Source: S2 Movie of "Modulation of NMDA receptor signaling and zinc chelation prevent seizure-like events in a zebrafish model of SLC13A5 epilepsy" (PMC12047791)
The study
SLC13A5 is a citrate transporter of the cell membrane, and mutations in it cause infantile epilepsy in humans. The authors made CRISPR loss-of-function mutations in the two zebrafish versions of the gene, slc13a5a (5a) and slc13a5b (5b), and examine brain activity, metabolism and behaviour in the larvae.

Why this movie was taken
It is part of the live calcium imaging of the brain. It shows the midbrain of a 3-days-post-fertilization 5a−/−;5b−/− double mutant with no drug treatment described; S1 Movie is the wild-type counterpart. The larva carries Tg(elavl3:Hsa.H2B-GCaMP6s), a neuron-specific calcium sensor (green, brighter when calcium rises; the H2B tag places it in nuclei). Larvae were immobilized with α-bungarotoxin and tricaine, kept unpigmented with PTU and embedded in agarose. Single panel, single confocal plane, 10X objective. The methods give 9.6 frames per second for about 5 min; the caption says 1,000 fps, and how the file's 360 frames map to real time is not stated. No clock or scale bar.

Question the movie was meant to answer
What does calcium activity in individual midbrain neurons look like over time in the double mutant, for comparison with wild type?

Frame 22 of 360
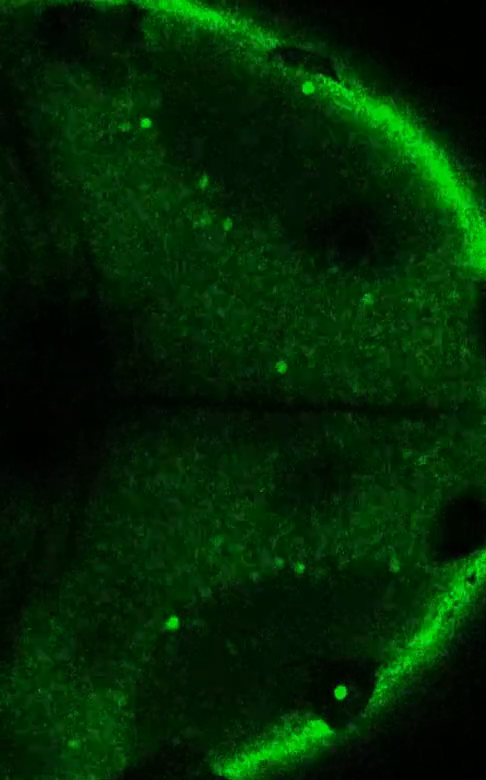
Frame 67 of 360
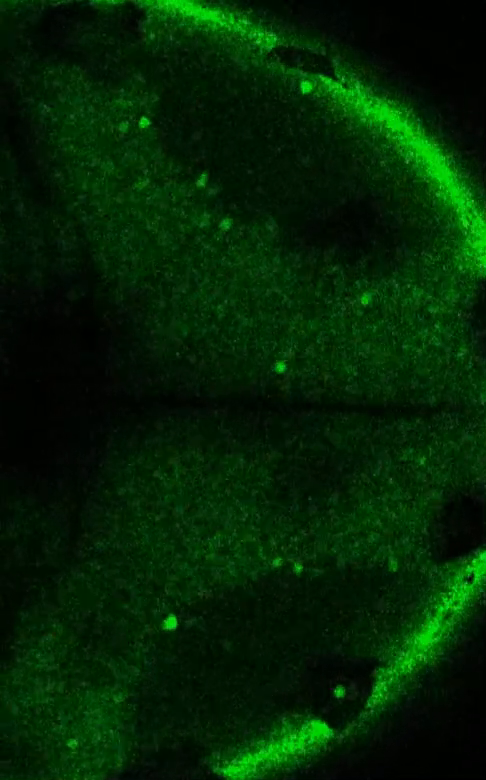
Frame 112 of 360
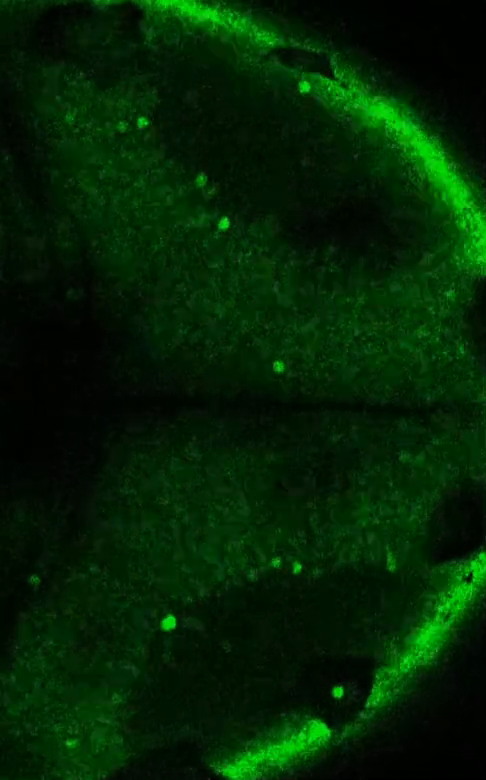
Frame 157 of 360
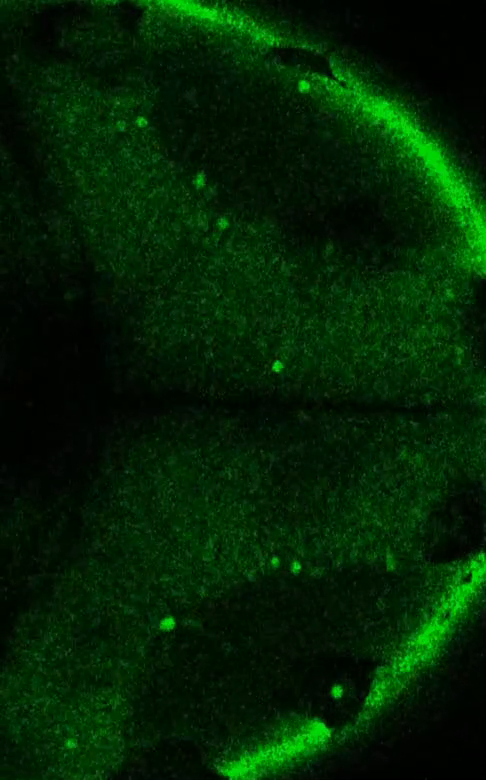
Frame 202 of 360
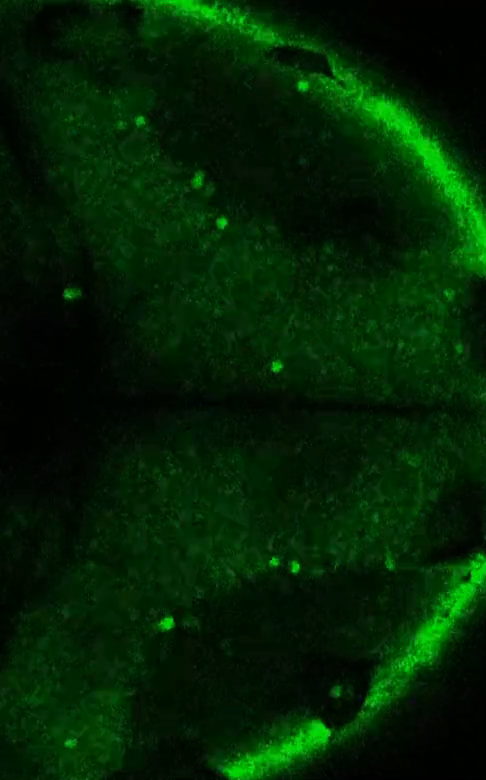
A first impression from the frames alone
One superficial cell holds raised calcium for over 100 frames, then makes a much shorter second rise. Seen: the nucleus is absent at frames 1 and 11, among the brightest cells at 21-22, still clearly raised at 134-165, and reduced to a diffuse remnant by 236-298. A compact nucleus is back at 329-349. Inference: two very different decays from apparently the same cell suggest that the first event engaged a long-lasting process, such as a depolarised plateau, repeated firing or slow calcium clearance, and the second did not. A metabolic or NMDA-receptor link to citrate is possible but untested. The cell's isolated position also leaves open whether it is a tectal superficial interneuron or another elavl3-positive cell.

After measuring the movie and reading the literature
One isolated nucleus stays bright, then flares again
In one mutant fish larva, one isolated cell near the brain surface kept a high calcium signal for roughly 180 movie frames (perhaps two and a half minutes), faded, and flared again more weakly, but the two flares faded at similar slow rates, so the first lasted longer because its signal was held up or renewed, not because it cleared more slowly.

What cannot be tested comes first. This is 1 nucleus in 1 larva, in one plane, with no electrical recording, z-stack or matched superficial cell. Cause, cell type and any effect of genotype stay open.

The event is real. An isolated nucleus in a dark pocket beside the skin is nearly invisible until frame 11, faint at 12-14 and fully bright by about 19. It stays bright past frame 160, fades to a remnant by about 240 and rises again at 318-323 to about 55% of the first, clipped peak. A faint structure beside it changes at neither onset. The profile narrows from about 5.0 to 4.2 px as it fades, where defocus would broaden it. Slow drift may still shape the sag and fade: steady neighbours brighten slowly, and 1 of 11 steady nuclei also sags and recovers.

The first reader's argument from two very different decays fails. From level 100 to level 50 the signal takes 32 frames the first time and 33 the second. Time constants are 43.8 frames (95% 37.4-51.1) and 45.6 (39.2-55.2); the late first fall is faster, 28.8 (24.5-36.1), which goes against exact equality but further against a slow clearance peculiar to the first event. What differs is time spent high. The first event sags, climbs again over some 50 frames and only then falls, which suggests renewed or continuing drive. Most isolated transients elsewhere fall with constants of 3.5-24 frames, one two-humped event at 47.5, so slow handling in this cell generally is also possible.

Of 42 closed sharp-onset events in six movies, this is the longest at 186 frames; 40 of the other 41 last 6-66 and the last is a slow ramp. No verified plateau of this kind was seen in 0 of 5 other movies. At a lower threshold, more long candidates appeared; four were inspected, three rejected and one is small and unfinished, while two others were not inspected. The single wild-type midbrain movie has dim events, so its strict count of 0 became 11 when the threshold fell. Mutant specificity is therefore not shown.

Time is inferred: 360 frames over about 312 s makes the plateau about 160 s.

The paper counts event frequency and amplitude and plots multi-humped events of tens of seconds, but not this cell. Sustained superficial interneuron responses and long synchronous ictal events are known. This is an unusually long case of a known kind.

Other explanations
Probabilities overlap where stated.
1) Slow clearance engaged only by the first event (first reader's option; about 5%). Against: the first fall is equal to or faster than the second, and there is a re-rise. For: nothing measured.
2) Uniformly slow clearance or indicator buffering plus several stimuli (about 15%, overlaps the best explanation). For: tau about 44-46 frames after both events against 3.5-24 in most others. Against: one other, two-humped event gave 47.5, so slow falls can also follow from drive; late first fall is faster.
3) Focus drift. As cause of the onsets about 3%; as contributor to sag, hump or slow fade about 25%. For: 5-7 px lateral drift, steady neighbours brighten slowly, 1 of 11 has a sag and re-rise. Against: profile narrows rather than broadens, the faint neighbour is stable, nearby nuclei rise while this one falls, and a second rise to 107 after a fall to about 15 would need a far brighter cell if defocus had caused the fall. Needs a z-stack; cannot be run.
4) Two cells in the pocket (about 5%). For: a faint second structure 13 px away. Against: the second rise returns on the drifted track of the first.
5) Non-neuronal or unhealthy cell (about 15%). For: isolated site; the paper reports more apoptosis. Against: return to near baseline, unchanged size, re-activation. Needs a marker; cannot be run.

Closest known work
Nearest: PMC12047791 (source; opened in passages and figures): same movie, more calcium events and multi-humped traces in mutants. What is left as new is only the timing of this one cell: a plateau of about 180 frames, then a second event with a similar fall. PMC6418075 (opened in passages): superficial tectal interneurons at 7-8 dpf give sustained responses to moving objects; possibly the same cell class, differs in stimulus, age and genotype. PMC6424556 (opened in passages): PTZ zebrafish, long ictal calcium events, brain-wide and synchronous rather than one cell. PMC11458748 (opened in passages): elavl3:H2B-GCaMP6s larvae under tricaine, midbrain effects mild; no single-cell plateau in passages. PMC4244806 (opened in passages): nuclear GCaMP3 half-decay 1.6-2.2 s in cultured neurons; different sensor. PMC7140665: search listing only, not opened.

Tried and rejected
Very different decays: rejected. Duplicated frames: none. Focus as cause of onsets: rejected by the stable faint neighbour, position and profile width; as contributor to slow changes: not rejected. Long candidates in other movies: S3 (551,203), S10 (504,513), S7 (498,461), S3 (387,239), S8 (678,379) rejected on traces and pictures; S10 (523,441) small and open. Fit of the first event in a check hit its bound (200 frames) because it began before the re-rise; not used, nor were the two other fits at that bound. Zero events in S1: shown to be a threshold effect. The earlier statement of 41 other sharp-onset events was corrected: 48 others, of which 41 closed.

